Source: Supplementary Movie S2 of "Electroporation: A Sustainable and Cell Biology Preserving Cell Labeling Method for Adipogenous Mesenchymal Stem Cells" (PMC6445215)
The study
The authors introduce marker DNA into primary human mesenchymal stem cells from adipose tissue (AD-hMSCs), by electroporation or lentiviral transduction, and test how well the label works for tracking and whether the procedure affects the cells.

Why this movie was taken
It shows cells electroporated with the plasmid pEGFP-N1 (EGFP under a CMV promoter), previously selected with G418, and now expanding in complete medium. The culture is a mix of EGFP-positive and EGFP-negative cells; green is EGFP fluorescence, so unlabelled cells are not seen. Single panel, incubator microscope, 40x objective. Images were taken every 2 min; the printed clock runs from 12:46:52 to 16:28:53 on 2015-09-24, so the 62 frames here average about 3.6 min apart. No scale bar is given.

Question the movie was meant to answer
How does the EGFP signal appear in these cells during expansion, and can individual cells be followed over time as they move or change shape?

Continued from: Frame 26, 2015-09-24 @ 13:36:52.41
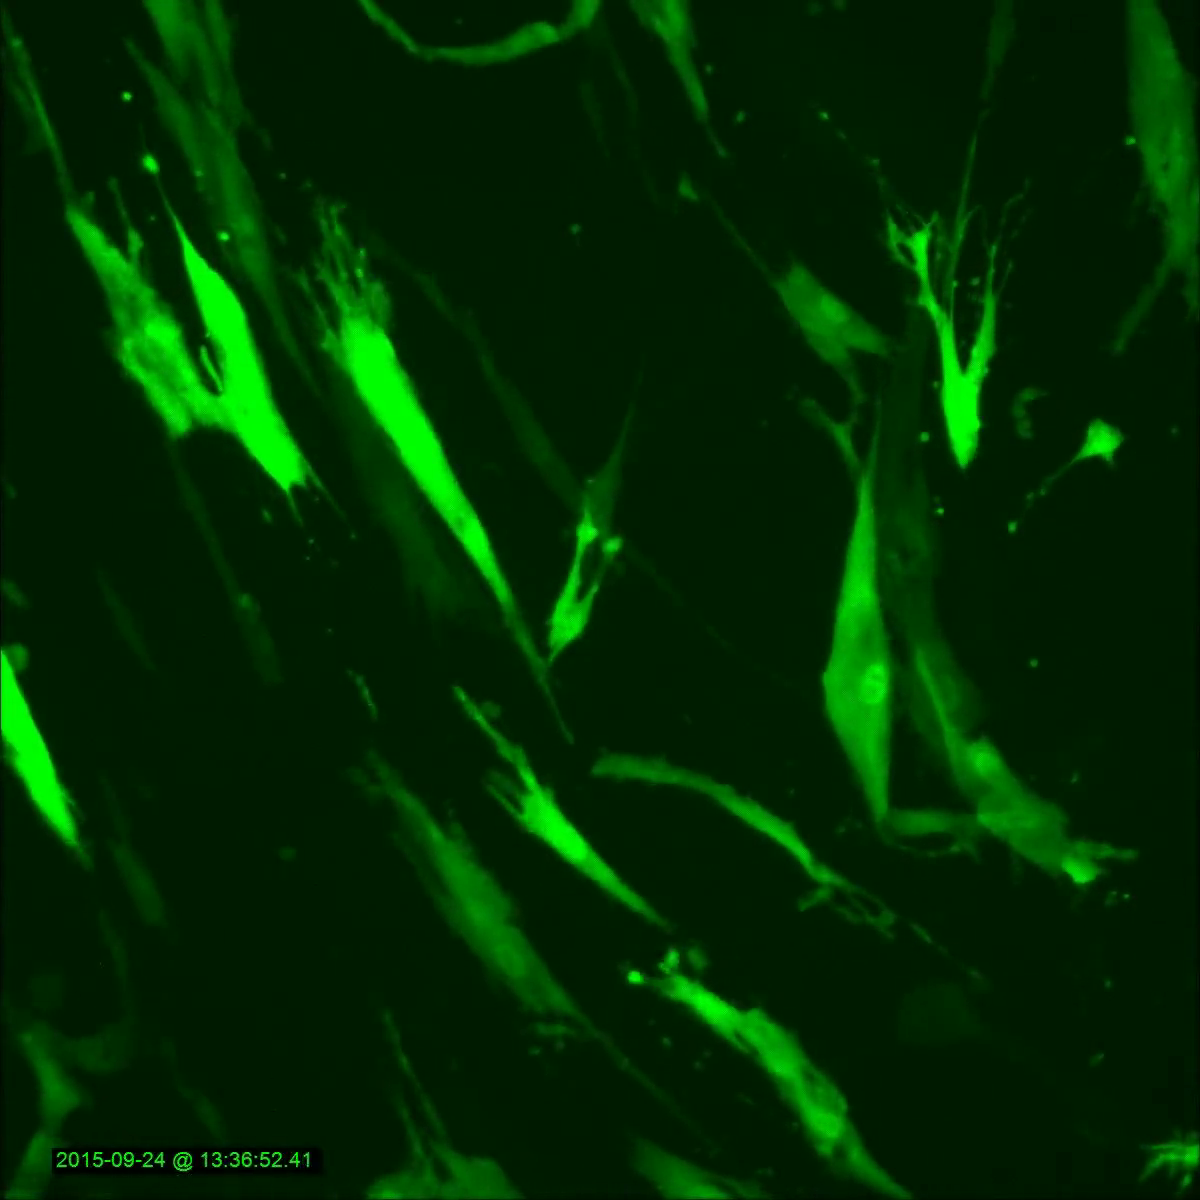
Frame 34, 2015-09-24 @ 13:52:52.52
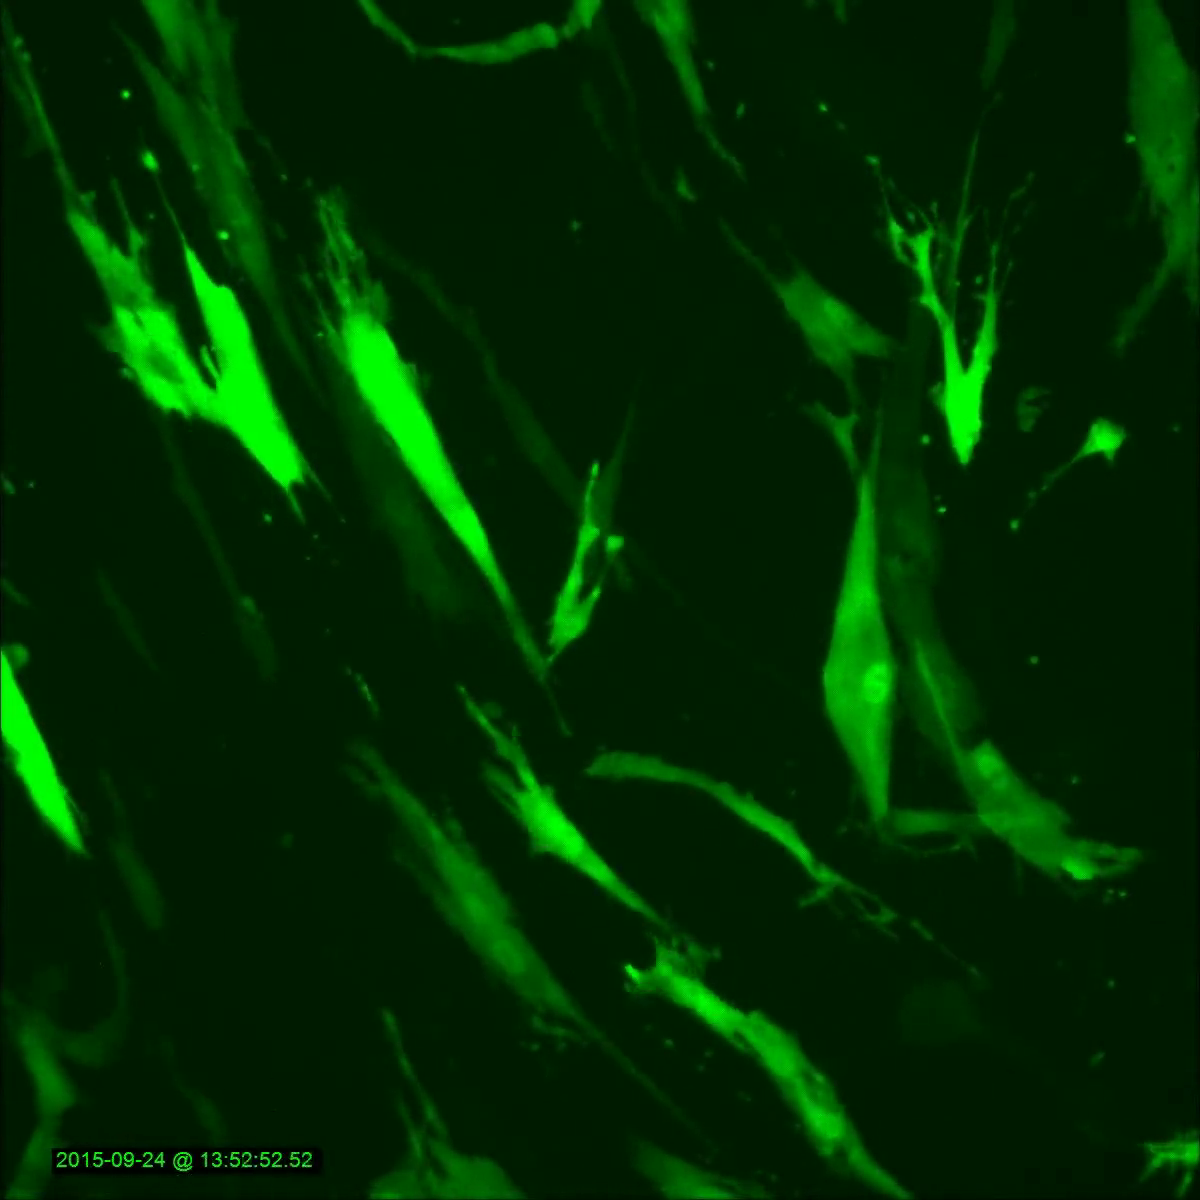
The cells still remodel from their ends with little body travel, but one of them now sustains growth in a single direction. The small two-pronged cell beside the central bright spindle's tail steadily lengthens a thin process from its left prong over these 16 minutes, probably by actin-driven extension along the group's axis. A nearby dim cell may be guiding it.

The left pair changes most. In the pale cell, the area of strong EGFP grows by about 70%, joined in projection to the bright left spindle and ending in a sharp border against the still-pale remainder. Over the same minutes the bright spindle's upper neck thins and a shoulder forms below it while the distal strand stays anchored. Cytoplasm is probably being squeezed out of the neck, perhaps into an arm spreading along or over the neighbour; thickening of the neighbour is also possible. A leak of EGFP through a fused opening fits less well, because so small a free protein should even out along a continuous cytoplasm within minutes rather than keep a sharp border.

The lowest spindle's knobs give way to a splayed, spiky end, which favours recoverable blebbing over breakup of the process. That end now meets the short bright spindle's tip in projection, though overlap cannot be distinguished from contact.

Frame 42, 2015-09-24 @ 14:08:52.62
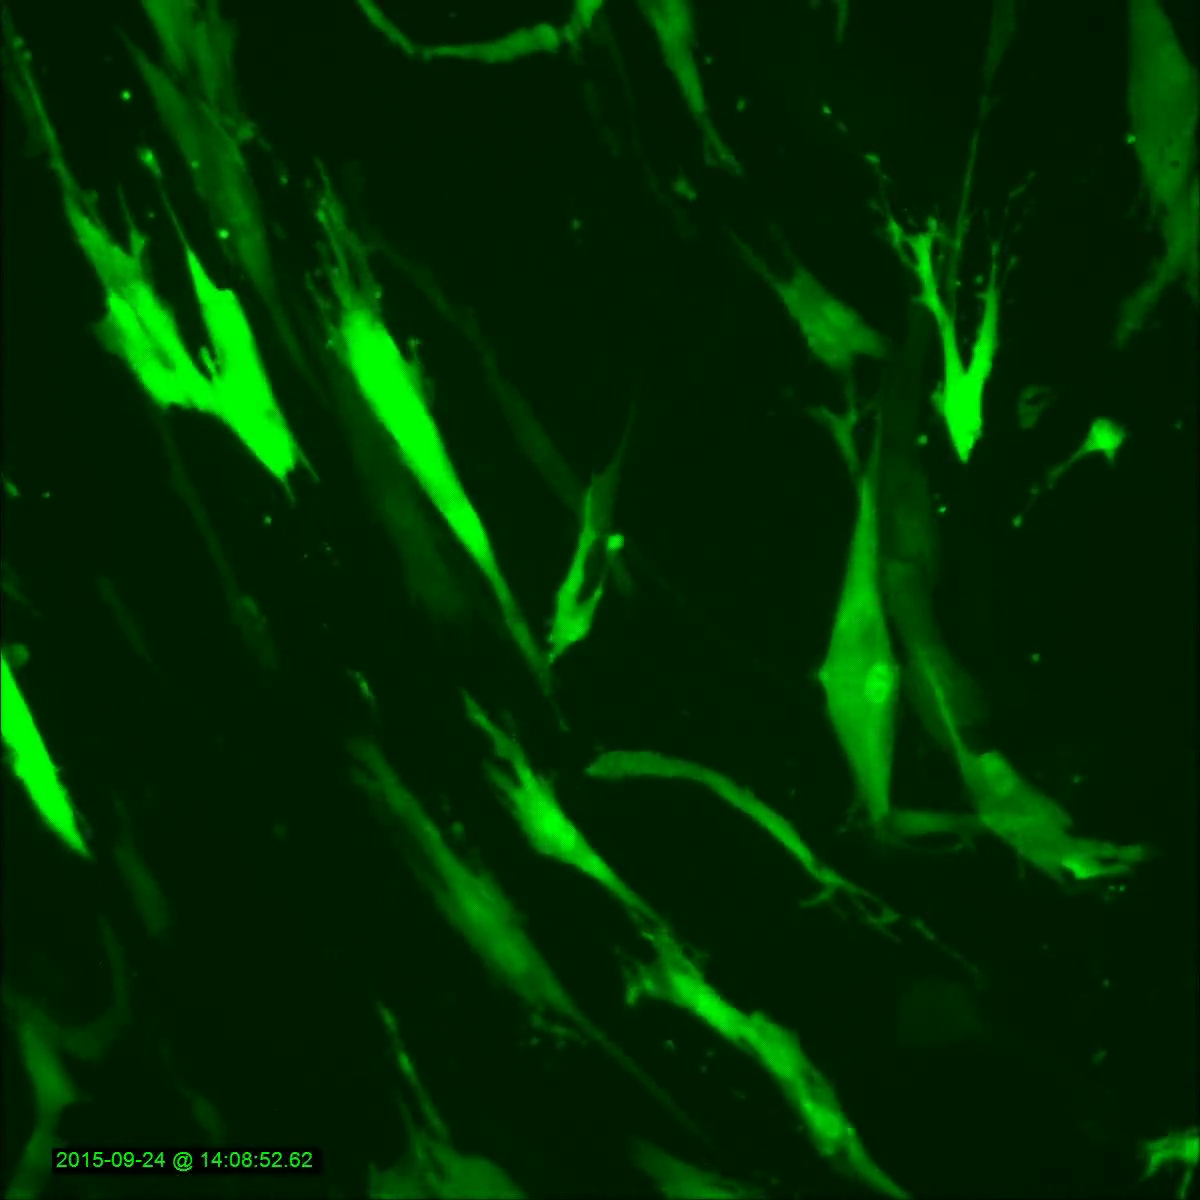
The cells go on remodelling their ends, mostly without body travel. One clear change is outgrowth from the central bright spindle's upper tuft: its longest strand creeps outward over these 16 minutes, while the cell body and nearby debris stay almost fixed. A retraction fibre would lengthen as the body pulled away from a fixed tip, so this strand is more likely an actin-driven filopodium; my earlier reading of these tufts as mainly retraction fibres was too broad. The same cell also raises small bumps along one flank that become a spiky lobe, probably a local ruffle or bleb.

The left pair keeps redistributing. The strongly labelled arm beside the bright left spindle grows by about a quarter and its sharp front moves farther along the pale cell, while the spindle itself draws in its lower end and loses some 7% of its bright area. Opposite changes in the two lobes fit cytoplasm shifting from one to the other, although contraction of one and thickening of the other could look alike.

The small two-pronged cell's left process stops advancing, and its bright tip shortens, so its growth was not sustained. The lowest spindle loses its remaining bright knob but keeps a splayed end against its neighbour, which again suggests reversible reshaping. EGFP still marks the same individuals.

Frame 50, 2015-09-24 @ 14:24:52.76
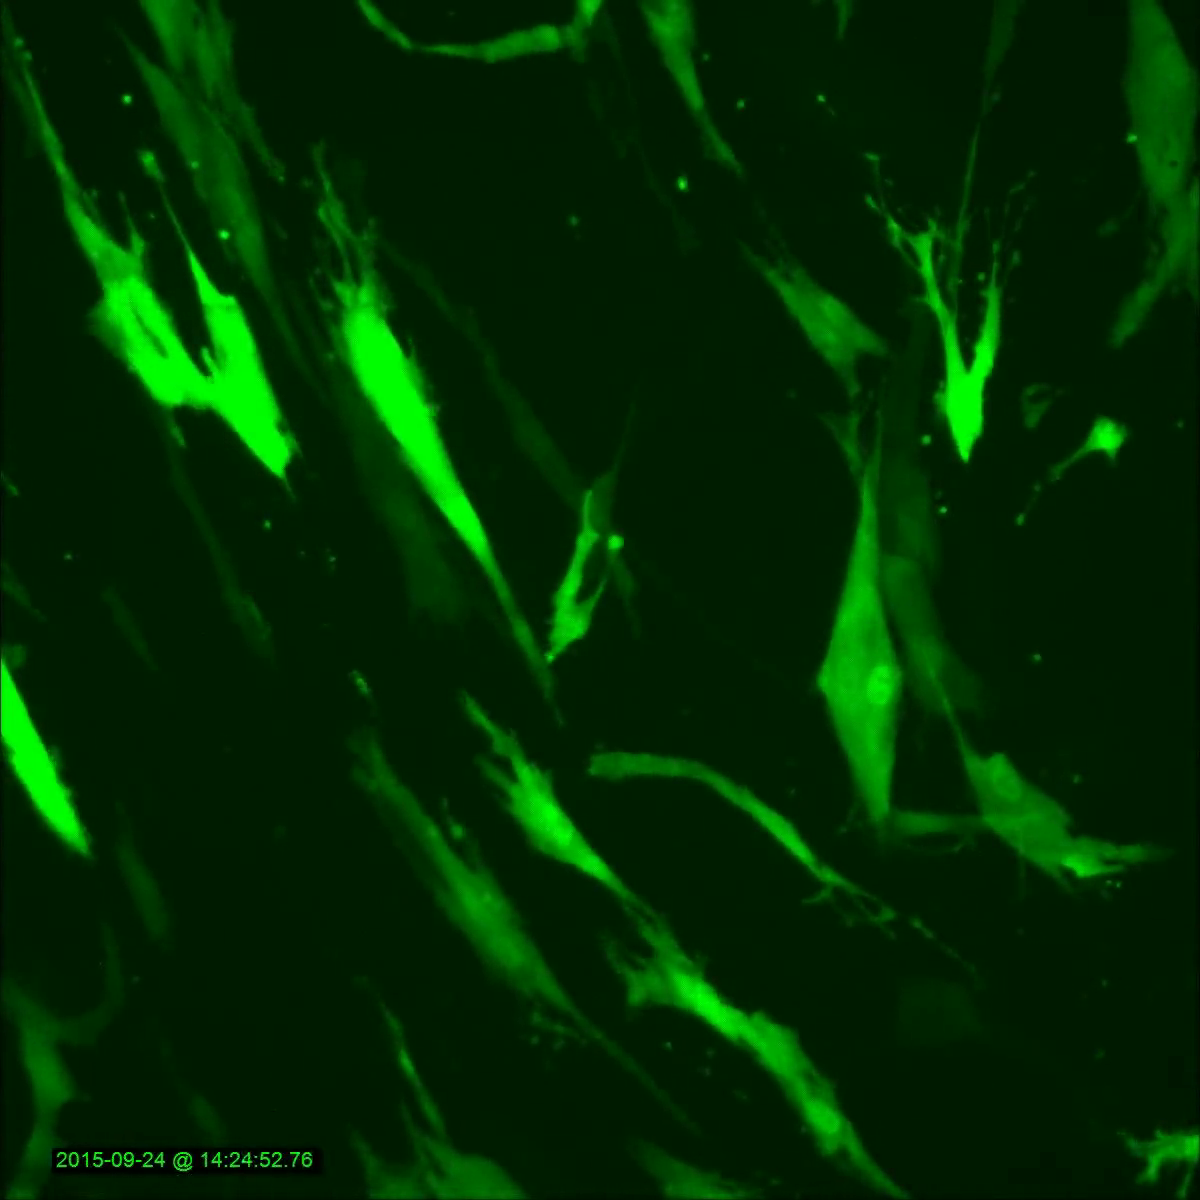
The cells keep turning over protrusions at both ends and along their flanks while most bodies stay anchored. The lowest spindle's splayed upper end broadens into longer spikes beside its neighbour, probably through renewed actin assembly; apparent contact has caused no visible withdrawal, though the cells may only overlap. At the lower right, the dim cell draws its end into a longer point, and the spiky cell at the corner also extends.

The central spindle gives a first hint of net movement: its bright body creeps about 2 to 3% of its length toward the upper tuft, front and rear edges shifting together, as expected if protrusion there is beginning to gain traction. The tuft persists and webs slightly at its base, while the flank lobe shrinks to low bumps, fitting a transient ruffle or bleb.

Other structures are reversing. The large right-hand spindle's forked upper branch loses its sharp arms and dims, consistent with thinning or partial withdrawal, and gives no support for a lasting link with the pale cell. The bright left spindle loses a fine spike near its lower end and shrinks slightly, while the adjoining bright arm grows slightly and forms a small new protrusion below it. EGFP remains steady enough to follow these exchanges.

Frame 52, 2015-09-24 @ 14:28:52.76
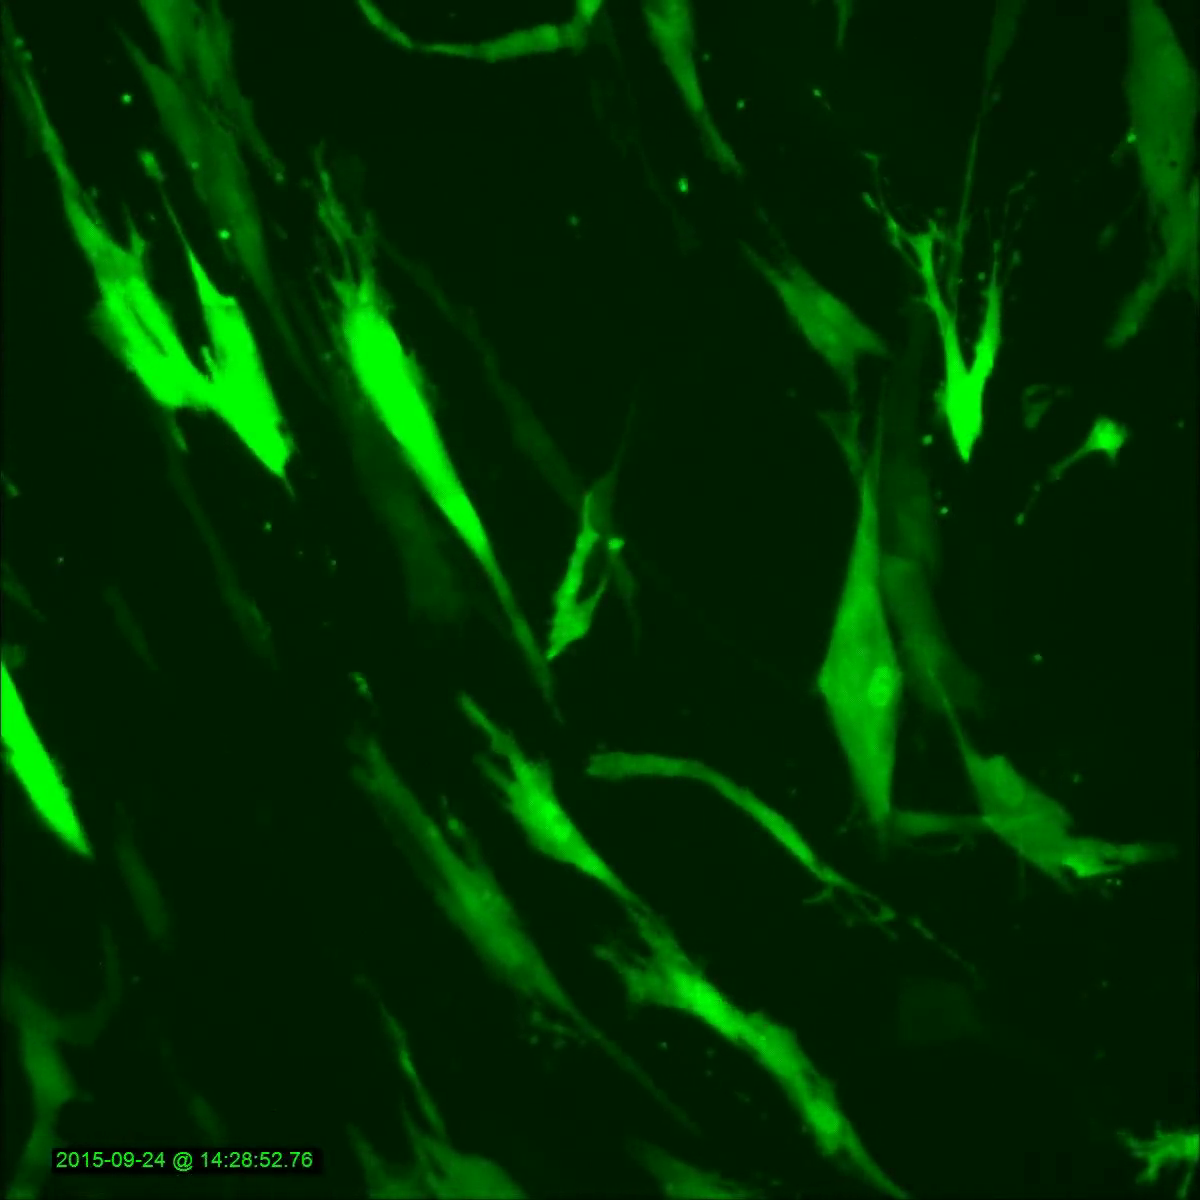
The cells stay anchored and keep only their most active ends moving, as expected over four minutes if protrusion outpaces any movement of the body. The lowest spindle continues the outgrowth seen earlier: the outermost spike of its splayed end reaches a little farther sideways, away from the short bright spindle's tip, while its body stays in place. Actin assembly probably drives this, and the sideways course may reflect free substrate beside the neighbour, although unlabelled cells could occupy that space.

The dim cell at the lower right also lengthens its drawn-out point slightly, so that extension is persisting. The new protrusion beneath the bright left spindle remains and may be a little longer, but the change is close to the limit of what can be resolved.

The central spindle keeps its tuft and tail almost unchanged, suggesting that its adhesions are holding. EGFP brightness is steady, and every prominent cell remains traceable.

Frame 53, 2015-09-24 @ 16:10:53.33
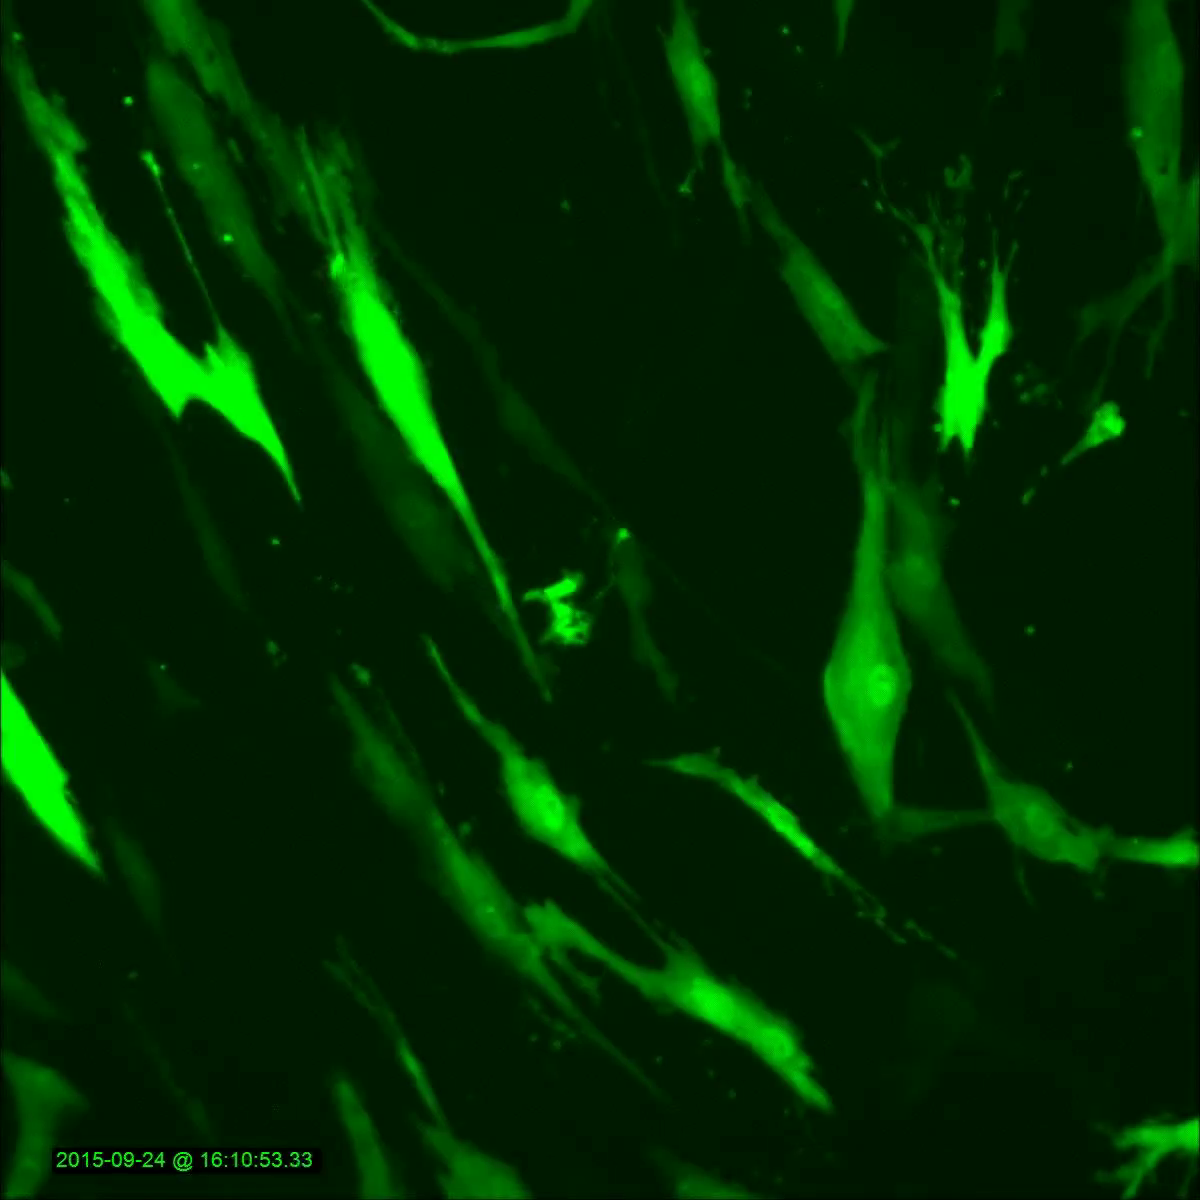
Over this longer gap of 102 minutes, several cells at last turn end remodelling into displacement. The lowest spindle reaches farther with its upper process, now overlapping the pale spindle beside it, while its lower end withdraws and its body shifts the same way. The central spindle likewise moves toward its tuft, and its rear narrows to a thin tail. That coupling suggests traction at one end with actomyosin-driven rear release, though the sequence is unseen. The short bright spindle also advances its upper tip, and the curved spindle beside it withdraws its near end by about a seventh of its labelled length.

The left pair changes most. Bright EGFP now fills a long arm where the pale neighbour lay, while the bright left spindle's own lobe loses more than half its bright area and pulls away from its upper tip, lengthening the thin thread to a nearly fixed bead. This fits a cell body shifting into the arm and leaving a retraction fibre.

The small two-pronged cell loses its long prongs and collapses into a compact, irregular mass with one short prong. A beaded thread still runs toward the bead at its old prong tip, so contraction away from an anchored point is likely; death or fragmentation remains possible. Most prominent cells stay bright and traceable, but the larger shape changes make matching less certain.

